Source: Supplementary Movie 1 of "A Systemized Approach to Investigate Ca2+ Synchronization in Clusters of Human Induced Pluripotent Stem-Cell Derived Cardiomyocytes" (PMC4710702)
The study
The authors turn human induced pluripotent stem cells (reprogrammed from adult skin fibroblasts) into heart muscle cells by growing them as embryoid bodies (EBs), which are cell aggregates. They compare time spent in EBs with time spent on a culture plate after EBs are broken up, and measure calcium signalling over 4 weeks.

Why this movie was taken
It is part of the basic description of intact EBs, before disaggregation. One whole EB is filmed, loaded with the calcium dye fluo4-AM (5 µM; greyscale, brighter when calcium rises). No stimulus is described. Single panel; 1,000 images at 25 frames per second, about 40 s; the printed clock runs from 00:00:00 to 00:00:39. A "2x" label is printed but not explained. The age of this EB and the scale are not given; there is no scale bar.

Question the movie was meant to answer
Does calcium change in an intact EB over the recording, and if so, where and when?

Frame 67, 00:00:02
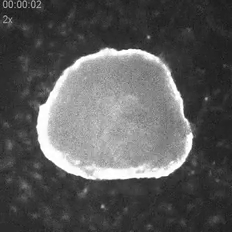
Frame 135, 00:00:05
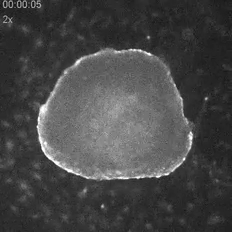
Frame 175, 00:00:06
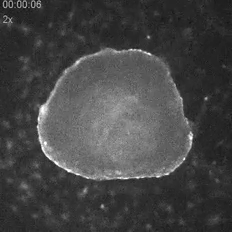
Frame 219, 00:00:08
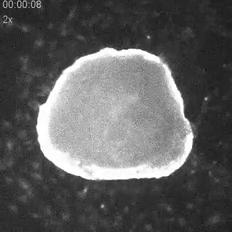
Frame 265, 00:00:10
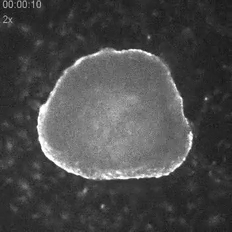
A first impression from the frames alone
Excitation seems to skip the rim: the top bulge fires after the shoulder but before the tissue between them. Seen: in each beat the shoulder rises first and the top bulge about 0.2 s later, while the margin joining them stays near rest (clearest at frame 628). The kymograph line crosses the margin between the two sites. Its seven onsets coincide with the global response, with no visible earlier step. A simple surface wave from shoulder to bulge should light that stretch before the bulge. Inference: a tract of deeper or poorly loaded cells may link the sites, the bulge may be more excitable and reach threshold first, or a hidden deep driver may have two surface exits with different delays. Such a route would resemble the insulated exit pathways described for the sinoatrial node, but nothing here proves one. The order repeats every beat, so it looks like fixed wiring.

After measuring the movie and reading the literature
A heartbeat signal seems to skip tissue
In one lab-grown clump of human heart cells, all seven filmed beats lit one spot on the edge, then a second spot 0.2 to 0.4 seconds later while most of the edge between them stayed near rest, and only then the whole clump.

What cannot be tested comes first: there is one calcium movie of one embryoid body (EB), no voltage, no depth and no scale bar. The order of events is seen; its cause is inferred.

The first reader saw a beat that jumps. In 7 of 7 beats the upper-left shoulder lights first, a small top bulge second, and the rim between them only with the rest of the EB. The pixels confirm the order. The shoulder leads the bulge by 220-376 ms, and the bulge leads the gap by 68-172 ms (less than one 80 ms sample in beat 1). At the last frame before the main beat, the shoulder is at 82-89% of its peak, the bulge at 24-73% and the gap at -2 to 5%. The gap later fires fully, so it is loaded and excitable. A weak strand beside the shoulder, 9-23% of peak, shows that faint signals are detectable; it also shrinks the dark stretch to about 14 of 47 pixels.

'At rest' needs a limit. The baseline is falling, and against rim right of the bulge the gap stands 8.2 +/- 0.9% of peak higher, though no higher than rim on the shoulder's other side. Another correction gives 8-10%, with the left rim similar. A small graded rise is therefore not excluded; a full transient is.

Two parts of the first reading change. The lag is not fixed wiring: it shortens as the beat interval falls from 6.4 to 5.1 s. And the bulge does not look like the exit: tissue on its right fires 21 +/- 5 ms after the left rim in 7 of 7 beats. That timing is interpolated, only three beats were caught mid-rise, and the correlation of shoulder-bulge with shoulder-left lags (r=0.78) leaves a relay possible.

The best explanation (about 50%) is that shoulder current spreads passively through tissue below threshold, the more excitable or less loaded bulge fires first, and the heavy main body follows. At the paper's mean EB size the speed between sites is about 0.6-1 mm/s, against 1-6 cm/s in hiPSC tissue, which suggests waiting at threshold. An unseen strand (about 22%) or an entrained second pacemaker (about 17%) remain. Insulation has no evidence.

The source caption names the top-left leading cluster only; Figures 1-3 and 5-7 show no intact-EB calcium. The nearest opened paper shows activation across heart scar. What is left as new is this order across excitable rim in one human EB: a new case of a known kind.

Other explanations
1. A thin strand or deep tract carries an active impulse between the sites (exit-pathway-like). For: widefield image; a strand leaves the shoulder towards the bulge in 7/7 beats and strengthens over beats (9 to 23%); a gap rise of a few percent above far rim is not excluded. Against: a strand as bright as the one seen stops about 14 px short; inner strips dark; EBs in the paper about 48 um thick. About 22%. Insulation itself has no evidence.

2. Bulge is its own pacemaker, entrained by the shoulder. For: lag changes with rate; entrainment is well known (PMC13134431). Against: the bulge never leads or fires alone in 7 of 7 beats. Overlaps with the main explanation; the movie cannot separate them. About 17%.

3. One hidden driver with two surface exits. For: surface imaging cannot exclude it. Against: no earlier signal seen; lag varies by 156 ms. About 5%.

4. Calcium or messenger wave between cells. Against: 0.6-1 mm/s seems too fast for ordinary intercellular calcium waves (established knowledge), and the gap lacks a full transient. Stretch not excluded. About 3%.

5. Artefact (codec, scatter, saturation, motion, overlap of the two sites). Against; separate centres with different onsets. About 3%.

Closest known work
NEAREST OPENED: PMC4886689 (passages read). In injured mouse hearts current spreads passively across scar and activates discrete points on the far border. Same: far side activated across tissue that is not itself firing. Differs: non-muscle scar, voltage, injured heart; here the gap tissue is excitable and fires later. LEFT AS NEW: the leader, second site, then main-body order across still-excitable rim in one spontaneously formed human EB.

PMC4710702 (source; passages read): leading cluster named, the rest not described in what I read.
PMC6864514 (opened): TBX18 pacemaker spheroids driving a muscle sheet; same source-sink principle, engineered rat tissue, no skipped zone in passages read.
PMC9583221 (opened): conduction 1-6 cm/s in hiPSC sinoatrial-type tissues; speed comparison only.
PMC5584965 (opened): model of sinoatrial exit pathways with an insulating border; no insulation shown here.
PMC8068396 and PMC13134431 (opened): reviews of source-sink delay, exits and mutual entrainment.
PMC7641277, PMC12900431: abstracts only in search.
Ten searches found no such order in an EB; open titles and abstracts only, and older EB electrode-array work is not covered.

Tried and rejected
First rim contour included background halo; replaced by an edge-traced rim. Rejected: codec freezing, motion, unloaded gap, early signal deeper inside.
The first reader's own refuter (a small rise in the gap between shoulder and bulge times) was run three ways and is ambiguous: near zero on raw baseline, 8.2 +/- 0.9% above far rim, 0.1% above the shoulder's other side; 8-10% with own-decay extrapolation, where the left rim also reads up to 10%.
Shared fast decay of shoulder and bulge: not specific, other rim points are as fast.
Bulge as relay to the body: not supported by order, but the lag correlation r=0.78 leaves it open; the negative correlation r=-0.79 with bulge-to-left time is partly built in by the shared bulge time.
Full frame rate could not be reopened.

